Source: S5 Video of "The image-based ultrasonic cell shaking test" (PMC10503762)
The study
The authors develop a method to shake cultured cells at ultrasonic frequency while filming them under a microscope. Human osteosarcoma cells (MG-63 line) are grown on a clear plastic (PMMA) strip inside a silicone (PDMS) well. The strip is glued at one end to a sonotrode vibrating at 20 kHz (one cycle per 50 µs), and its length is tuned so that it resonates along its long axis.

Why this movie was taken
It is one of several example recordings of live cells during shaking; this one shows cells with long connections and attachments. The stated protocol is 20% sonotrode power, a 40x phase contrast objective, pulsed laser illumination and 500,000 frames per second. The cells carry no fluorescent label; grey levels are transmitted-light contrast. Single panel; the printed clock runs from 0 to 118 µs, about 2 µs per frame. Scale bar 100 µm. Ring patterns in the background are laser interference at the camera sensor's cover glass. The position along the strip is not stated.

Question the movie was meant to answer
How do the cells, and the long connections and attachments, behave during 20 kHz vibration of the substrate?

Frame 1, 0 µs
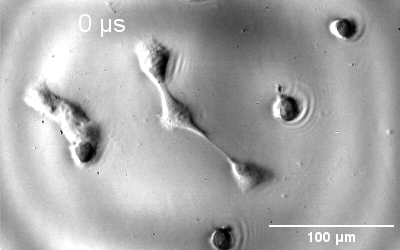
MG-63 osteosarcoma cells hold on to a surface through integrin adhesions coupled to a contractile actin cortex and stress fibres, and here that surface, the PMMA strip, is what gets shaken. The 118 µs recording spans just over two 20 kHz cycles. Actin turnover, adhesion remodelling and migration take seconds to minutes in other work, so any movement within this clip should be passive mechanics: cells carried by the strip, lagging behind it through inertia and fluid drag, or deforming.

The cells offer a range of attachment states to compare. Three spread cells form a chain, joined by a short, thick neck and by a thin strand, roughly 30 µm long, that runs straight and tapers out of both cell bodies. That shape suggests a process under tension, though the frame cannot show whether it touches the plastic, or whether it is a migratory tail or a remnant of division. Nearby, several cells crowd into an elongated cluster with a rounded cell at one end. Three isolated cells, under 20 µm across, are compact and refractile, so they are probably weakly spread, freshly settled, mitotic or dying.

All outlines look intact, with no visible rupture or detachment. A single frame cannot show motion, and clock zero need not mark the onset of shaking.

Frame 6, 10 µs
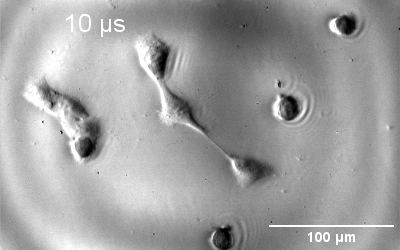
The strip is carrying the spread cells along as passive cargo. Over 10 µs specks on the plastic, the thin margins of the three-cell chain and the elongated cluster, including its rounded end cell, shift about 3.5-4 µm together, in the direction from the strand-tethered cell toward the neck-joined cell. The plastic slows from about 0.4 to 0.25 m/s but has not stopped. The strand does not ride as rigidly: its roots advance nearly 3 µm but its midspan only about 1 µm, so it is probably not fixed to the plastic along its length. Its curvature changes by under 1 µm, so it still looks straight.

The isolated cells split. One follows about 2.5 µm of the shift, but two barely move, and a speck beside one of them pulls away as the plastic slides. Those two are therefore weakly coupled to the strip, which supports poor adhesion over merely compact shape. At 20 kHz in water, viscous drag entrains only about 4 µm of fluid above a surface, so a loosely held, rounded cell probably sits mostly in still medium and stays put by inertia. Whether they retain compliant tethers or none cannot be told yet.

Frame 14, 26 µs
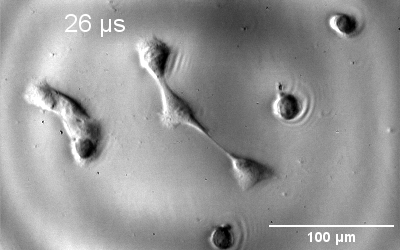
The strip reverses and carries the spread cells back, so their adhesions hold through the turn. Specks on the plastic turn at about 15 µs and have returned about 2.6 µm; the lowest margin of the tethered cell follows almost equally. Thick bodies turn later, at 17-21 µs, and the neck-joined cell's body lags most, with only about 0.6 µm regained. The shading along the cluster's convex edge and in the tethered cell is redistributed too. This fits passive shear, with adherent bases leading and tall bodies lagging by inertia, although refraction could contribute.

The strand's midspan also lags: it goes on in the old direction until about 21 µs and has barely turned, leaving a slight bow of about 0.6 µm relative to its roots. It does not buckle, and no length change is resolved.

The isolated cells respond late. The partial follower overshoots the strip's turn, peaks near 18-20 µs and has returned about 0.6 µm, so it is not rigidly anchored. The other two end about 1 µm farther along the old direction, while the speck beside one closes back toward it. Soft tethers or fluid drag could each delay them. No cell visibly tears or detaches.

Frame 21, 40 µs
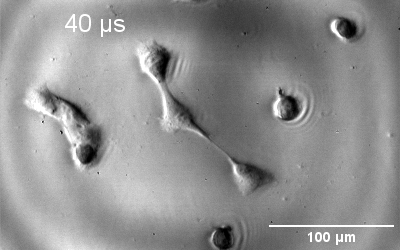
The spread cells ride the strip through its fastest return stroke and into the next turn, still without visible slip or tearing. Specks on the plastic travel about 3.9 µm, from the neck-joined end of the chain toward the tethered cell, and stop at about 40 µs, half a cycle after the turn near 15 µs. That implies an amplitude of about 3.2 µm and a peak speed of about 0.4 m/s. The cluster and the margins of the tethered cell keep close to this motion. The neck-joined cell's thick body does not: it also covers about 3.9 µm, but from a late start, so it is still moving and over 1 µm short as the plastic stops. Elastic and viscous shear between base and body would give such a lag.

The strand's midspan covers only about half the plastic's distance and now bows about 0.8 µm to the opposite side from before, so it is probably dragged by the medium while its roots pull it along.

The isolated cells stay split. The partial follower covers about 3.3 µm, several microseconds late and with its outline visibly elongated, so it shears as well as moves. The other two move only about 1 µm or less while the plastic and the speck beside one slide past; inertia still dominates over their tethers or drag.

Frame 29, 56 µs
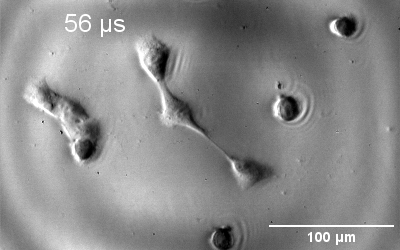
The spread cells start a second cycle, carried back by the strip through adhesions that have now survived another turn. Specks on the plastic move little until about 44 µs, then accelerate, covering about 4.7 µm from the tethered cell toward the neck-joined cell. The strip's turns, near 15 and 40 µs, are half a cycle apart, so the response is still paced by the substrate.

Body lag grows with the stroke. The cluster's shaded convex edge moves about 3.4 µm and the tethered cell's body about 2.8 µm, while the neck-joined cell's body, which keeps advancing in the old direction until about 46 µs, gains only about 1.7 µm net. Shading changes again. This supports recoverable shear of tall cytoplasm over adherent bases, though changed refraction could exaggerate it. The strand's midspan turns last, at about 47 µs, and shows almost no net shift; its bow of nearly 1 µm is beginning to relax, without visible buckling.

The partly following isolated cell again starts late and moves only about 1.5 µm, as expected for a compliant or viscous attachment. The other two stay within 1 µm, and the speck beside one pulls away again, repeating the first stroke. Their weak coupling is therefore reproducible. No cell visibly ruptures.

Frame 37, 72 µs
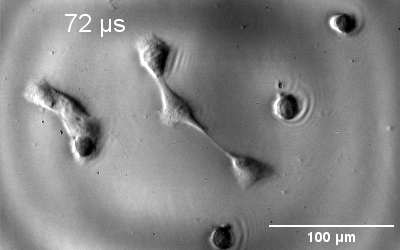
The strip goes through another turn at about 65 µs, and the cells' tall bodies catch up with their adherent bases only after it. Specks on the plastic finish the stroke, turn and come back about 1 µm, for a net gain of about 0.7 µm. The cluster's rounded end cell advances about 2.6 µm toward the neck-joined end of the chain, turns at 66-68 µs and has started back. The bodies of the tethered and neck-joined cells gain about 2.8 µm and turn later still, near 70 µs. This delayed recovery fits viscoelastic shear: cortex and cytoplasm stretched by inertia and fluid drag, then pulled back over bases that hold. Part of the shading change along the cluster's convex edge may be refraction.

The partly following isolated cell also drifts about 2.5 µm in this direction, completing its response after the plastic has turned, as soft tethers or entrained fluid would allow. The other two move only about 1 µm.

The strand's midspan advances about 1.5 µm, also ending late, and its bow swings to the other side by about 0.7 µm. The strand therefore flexes transversely as its roots drive it, without resolved stretch, buckling or tearing.

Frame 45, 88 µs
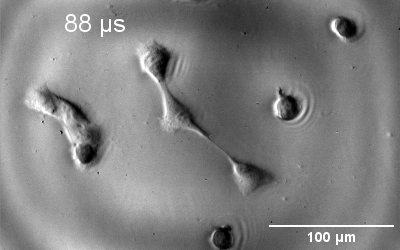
The spread cells ride the second return stroke of the strip on adhesions that still hold. Specks on the plastic travel about 5.3 µm from the neck-joined end toward the tethered cell, slowing by 86-88 µs, just before the turn expected at 90 µs. The cluster's rounded end cell, already moving at the start, covers about 5.5 µm and ends nearly in step. The neck-joined cell's body hardly moves before 74 µs, covers about 4 µm and is still over 1.5 µm short of its base. The lag is thus uneven between cells, probably reflecting height and how much of the body is anchored. Cells return close to the same shape as one cycle earlier, so the shear leaves no visible residual deformation over this time.

The strand's midspan covers only about a third of the plastic's distance, and its bow swings through zero back toward the neck-joined end by about 0.5 µm. It flexes repeatably without visible buckling.

The partly following isolated cell again starts late and covers about 3.4 µm, consistent with compliant tethers or fluid drag. The other two stay within about 1 µm, and the speck beside one slides back against it: inertia keeps those cells nearly stationary while the plastic moves beneath. No rupture or detachment is visible.

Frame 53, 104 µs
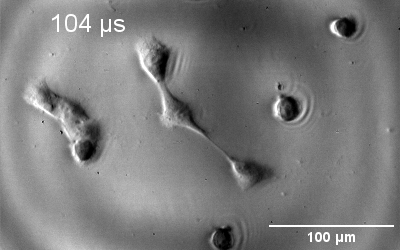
The strip turns at 90 µs and starts a third stroke in the first direction, and the spread cells' adhesions hold through this turn too. Specks on the plastic move little until about 94 µs, then accelerate, ending about 3.8 µm from their start, displaced from the tethered cell toward the neck-joined cell, most of it after 98 µs.

The tall bodies lag again: the cluster's rounded end cell covers about 3 µm, while the neck-joined cell's body, which went on in the old direction until about 96 µs, has gained only about 0.4 µm net. The frayed thin margins at the far ends of the cluster and chain extend farther beyond the bodies. Shading along the convex edge is redistributed as in the two earlier strokes in this direction, supporting repeatable shear of cortex and cytoplasm, although refraction may add to it. The strand's midspan hardly shifts on balance; it bows nearly 1 µm near 96 µs and then begins to relax, as in the previous cycle, without visible buckling.

The partly following isolated cell shows almost no net shift, as expected early in its delayed response. The other two shift by 1 µm or less, while the speck beside one pulls away with the plastic; inertia still dominates there. No cell visibly tears or detaches.

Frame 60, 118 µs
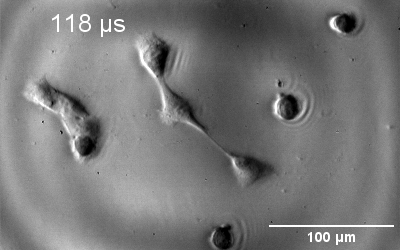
The spread cells finish the third stroke with their tall bodies catching up to bases that still hold. Specks on the plastic gain about 2.4 µm in the first direction, turn at about 115 µs and are just starting back. The cluster's rounded end cell covers about 3.4 µm and the bodies of the tethered and neck-joined cells about 3.5 µm, still gaining slightly or just stopping, so they recover the earlier lag as recoverable shear predicts.

The partly following isolated cell also moves about 3 µm, late again, while the other two shift only about 1 µm or less as the speck beside one pulls away. Attachment, and probably height in the fluid, thus sets how fully each cell follows.

The strand's roots move together, so its length stays steady, but its midspan covers about 1.8 µm, late, and its bow swings sides again. PMMA's 20 kHz wavelength is around 10 cm, so both anchors ride almost identical substrate motion; inertia and drag, not substrate stretch, probably bend the strand. No rupture or detachment is visible, but two cycles cannot reveal fatigue or delayed biological responses.

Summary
MG-63 cells hold the PMMA through adhesions linked to cortex and stress fibres. At this timescale they behave as passive, probably viscoelastic bodies carried from below and opposed by inertia and fluid drag. Specks on the plastic follow a steady 20 kHz sine along the shaking axis, about 6.5 µm per full stroke, turning near 15, 40, 65, 90 and 115 µs. The lowest margins of the spread cells move almost with the specks. Thick bodies trail by 2-6 µs: least in the cluster's rounded end cell, most in the neck-joined cell's body and neck, which also move less far (about 5 µm). They finish catching up only after the strip has turned, and repeat the same cycle, which fits recoverable shear over bases that held.

Isolated cells followed according to their apparent coupling: one covered about two thirds of the stroke, 5 µs late, while two moved only 1.1-1.4 µm, 10-12 µs late, as the plastic slid beneath. The strand's roots moved together, but its midspan moved about a third as far as the plastic, roughly 7 µs late, so it bowed up to 0.7-0.9 µm to alternate sides. No cell visibly tore or detached. Active remodelling is too slow to contribute here, so nothing in the clip shows a biological response.

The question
Spread cells stay attached for just over two cycles without visible slip or rupture. The long connection does not ride rigidly: it is pulled by its roots, lags and flexes, without resolved stretch or buckling. Compare 16, 40, 66 and 90 µs: the chain shifts back and forth, and the speck beside one isolated cell separates from it at 16 and 66 µs and closes on it at 40 and 90 µs.

The movie answers this partly. Whole-cell motion, differences in following and strand lag are clear. Body shear is likely, but refraction may exaggerate the shading changes. Adhesions are not imaged, submicrometre strain is unresolved, and the clip is too short to show fatigue, injury or signalling.

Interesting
1. Two isolated cells hardly follow the plastic, and nearly a quarter cycle late. A simple elastic tether would move them in phase or in antiphase, so coupling is probably mostly viscous, through the fluid or a very soft contact. Weak coupling is fairly certain; its cause is not. Paxillin or integrin labelling, interference reflection microscopy, viability dyes and a gentle wash afterwards would separate settling, mitotic and dying cells.

2. Tall bodies repeatedly lag by several microseconds. This could report cortex and cytoplasm mechanics at 20 kHz. At about 3 µm amplitude, carrying a 20 µm-wide body needs roughly 0.2 µN, a rough estimate that ignores added fluid mass. In rounded HeLa cells probed at 1-40 kHz, blocking actin polymerisation with latrunculin makes the cortex more viscous [PMC8131594]. Embedded beads or labelled nuclei, tracked with and without latrunculin or blebbistatin, should show whether the lag here depends on actomyosin. Confidence is moderate.

3. The strand's midspan moves roughly as water about 4 µm above an oscillating surface would, in both size and delay. I guess that it is suspended between its roots rather than adherent along its length; shading could shift the apparent line slightly, and motion along the strand itself cannot be seen. Interference reflection would show contact, laser cutting would reveal tension by recoil, and actin and tubulin labels would help distinguish a migratory tail from a division remnant.

